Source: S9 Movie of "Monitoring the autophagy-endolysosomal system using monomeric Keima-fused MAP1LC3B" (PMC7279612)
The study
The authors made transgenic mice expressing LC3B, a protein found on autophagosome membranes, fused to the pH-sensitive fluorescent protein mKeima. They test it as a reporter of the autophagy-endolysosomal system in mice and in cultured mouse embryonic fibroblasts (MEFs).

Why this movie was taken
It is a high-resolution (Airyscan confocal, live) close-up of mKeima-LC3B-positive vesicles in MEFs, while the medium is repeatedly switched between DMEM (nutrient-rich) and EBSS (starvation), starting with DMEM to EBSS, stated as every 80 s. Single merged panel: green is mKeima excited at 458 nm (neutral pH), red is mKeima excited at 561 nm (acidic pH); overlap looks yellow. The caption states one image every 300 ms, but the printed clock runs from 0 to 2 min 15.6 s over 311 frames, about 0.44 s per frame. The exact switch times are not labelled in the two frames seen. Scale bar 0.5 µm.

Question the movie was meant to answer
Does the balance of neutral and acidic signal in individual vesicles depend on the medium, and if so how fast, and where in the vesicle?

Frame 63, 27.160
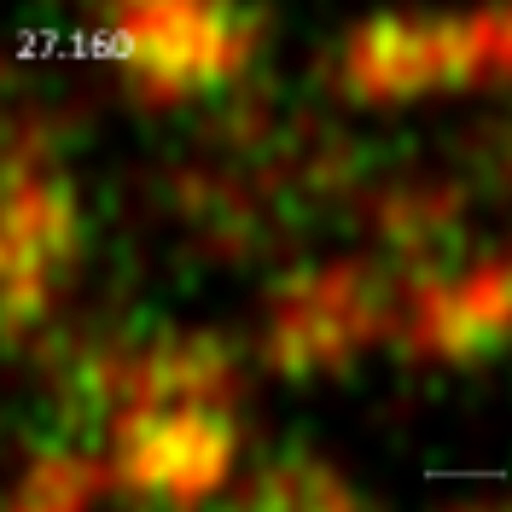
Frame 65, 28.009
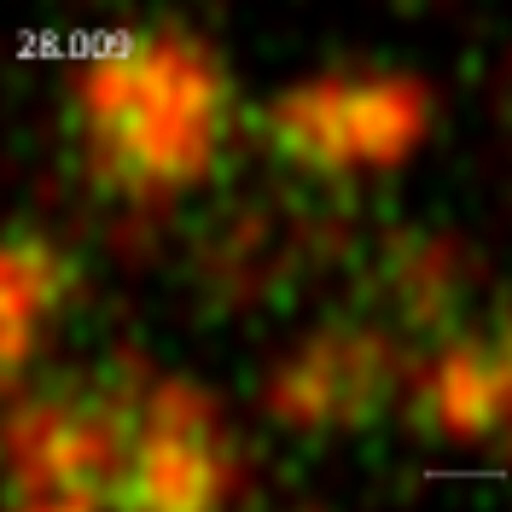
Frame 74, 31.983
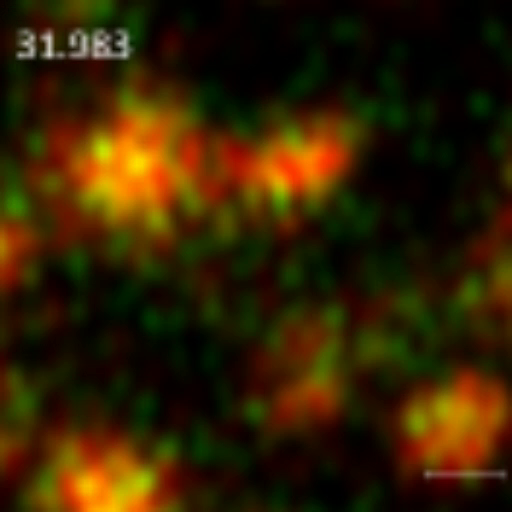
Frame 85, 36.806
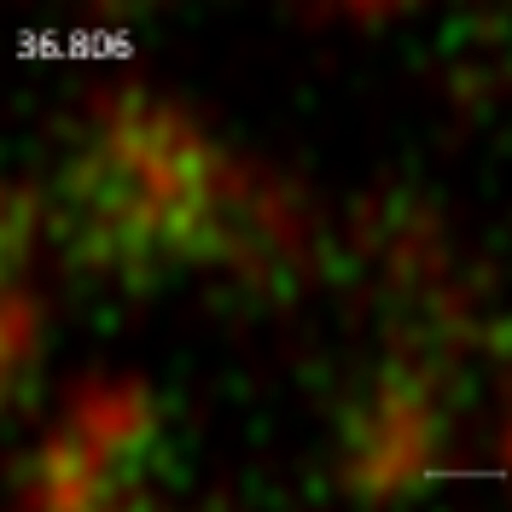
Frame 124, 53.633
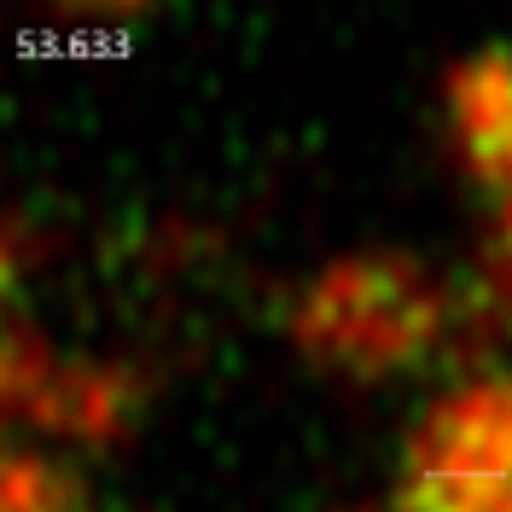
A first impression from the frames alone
The cytosol-facing LC3B pool may carry much of the reversible vesicle signal. Seen: weak signal between vesicles gains acidic mKeima after 26-27 s and becomes clearly more neutral after 115 s, in step with the vesicles. Established: LC3B is lipidated on both membrane faces, and mKeima changes most around mildly acidic pH, so a strongly acidic lumen should already be near saturation and respond little. Inference: a shift in cytosolic pH acting on unlipidated and outer-face LC3B could make vesicles appear to acidify and recover without any change in V-ATPase activity. Out-of-focus vesicles could also contribute to the haze.

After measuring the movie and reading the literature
Haze between vesicles changes colour with the vesicles
In one close-up movie, the faint glow between LC3 vesicles changed its acid/neutral colour by the same factor and within the same half second as the vesicles at both medium switches, so the movie cannot place the change inside the vesicles, but it also does not show that the cytosol causes it.

LC3B sits on both faces of autophagic membranes and is also soluble, so an mKeima-LC3B colour change need not come from the vesicle lumen. The first reader noticed that the faint signal between vesicles changes with them.

The tests that would decide the source (a separate cytosolic pH sensor, lipidation-dead LC3B, bafilomycin) cannot be run on these files. The available substitutes disagree.

The observation itself is correct. In S9, red/green doubles in EBSS and falls to under a third on return to DMEM, equally in 6 of 6 distance bins from vesicle core to far haze, at 2 of 2 switches in one field. Both steps take about two frames. S8, without a switch, has no step. In the dimmest pixels the first step is a loss of green rather than a gain of red. Frames 41 and 60 are exchange glitches. The authors' statement that the inner side shifts more than the cytoplasmic face is not borne out by these ratios, although resolution is limited.

Does the haze report cytosol? For it: 7 of 7 nuclear or diffuse regions in S4 change as much as vesicles, smooth and granular areas share one fold in S4 and S7, and one bright S7 nucleus goes 1.16, 2.34, 0.93, although that cell looks unhealthy. A spill-over model fitted only 3 of 8 S4 regions.

Against it: in the single chloroquine-pretreated cell of S16, EBSS left almost no lasting change in nucleus (0.17 to 0.19) or vesicles. In S11, chloroquine's slow de-acidification appears outside puncta nearly as strongly as in them (x0.39 against x0.36; nucleus x0.47), as expected if much of that light comes from vesicles. LysoTracker also rises in EBSS in S7, but it rises in a nucleus too, so it is not a clean luminal readout.

My reading, at about 50%, is that much of the S9 haze is unresolved vesicle light. A cytosol-driven signal stays at about 30%. Neither source nor cause is shown.

The paper reports the rapid shift, displays whole-cell ratio maps and assigns the change to luminal pH; a reviewer suspected a medium-switch artefact. The nearest independent result is that ammonia from glutamine alkalinises LC3 puncta within a minute; ammonia crosses all membranes and could move several compartments together.

What is left as new is narrow: the equal fold inside and outside vesicles. It is a caution that these movies do not localise the pH change to the lumen.

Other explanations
Probabilities overlap: several may act together.
1. Cytosolic/nuclear pH shift read by soluble and outer-face LC3B carries much of the vesicle signal: about 30%. For: 7 of 7 S4 regions, equal fold in smooth cells, 1 bright S7 nucleus; the diffuse live cell in Fig S3H. Established: mKeima ratio also responds somewhat near pH 7. Against: no lasting nuclear shift in S16 (1 cell); outside-puncta signal follows chloroquine in S11.
2. Cytosol and lumen move together through permeant ammonia or CO2/bicarbonate: about 40%. For: second-scale, reversible, field-wide; a brief neutral shift during exchange in S4 frames 32-33 (1.10 to 0.86); EBSS has 26.2 mM bicarbonate and no amino acids; glutamine-derived ammonia alkalinises LC3 puncta within 1 min. Against: bicarbonate did not change lysosomal pH in HEK293 cells; the small S16 response; no pH or ammonia was measured here.
3. Purely luminal inner-face change (the authors): about 25%. For: chloroquine results; LysoTracker Blue rises 43-50% in two S7 vesicle regions and falls back (75, 113, 74; 57, 82, 52). Against: no core excess in S9; LysoTracker also rose in a nucleus (105, 204, 145) and in a dim yellow cell (53, 65, 42), so it is not a clean luminal readout.
4. Optics, autofluorescence or exchange glitch: under 10%. Background does fall in EBSS (S4 4.0 to 2.4), but red and green move in opposite directions, fixed cells do not shift (Fig S3G), and S16 has the background drop without a lasting shift. Same-medium exchange is reported inert (S1, S2, not opened).

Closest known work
- PMC7279612 (source, opened): same movies, same rapid shift, read as luminal; no haze or nuclear measurement found.
- PMC9819001 (opened, passages), the nearest independent result: glutamine re-addition alkalinises LC3 puncta in MEFs within 1 min and lysosomes in L929 cells within 90 s through glutaminase-derived ammonia; removal acidifies. Same direction, somewhat slower; pHluorin and dextran probes; no comparison with signal outside vesicles in the passages read.
- PMC10068769 (opened, passages): NH4Cl and hydroxychloroquine raise lysosomal pH, bicarbonate does not; intracellular pH shifts modestly. HEK293 cells, no starvation switch.
Left as new: only the measurement that folds are equal in vesicle core, rim and haze in S9, and in smooth and granular areas in S4 and S7. Searches found no such test in titles and abstracts.

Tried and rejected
- Haze leading vesicles in time: no clear lead.
- Larger fold at the vesicle core, as the paper states: not found in S9; resolution limits this.
- Larger fold where puncta or LysoTracker are richer: absent in S4, weakly opposite in S7 (Spearman -0.15 and -0.24; blocks not independent).
- Spill-over regression as a decisive test: 3 of 8 S4 regions consistent, 5 of 8 not.
- S16 transient (nucleus 0.17 to 0.24) as a cytosolic step: coincides with loss of focus or light (vesicle green 109 to 23), not relied on.
- Large dark S7 nucleus: about 3 units, too dim for a ratio.
- Not run: S1, S2, S5, S6, S10, S12-S15, as the five-movie limit was reached.

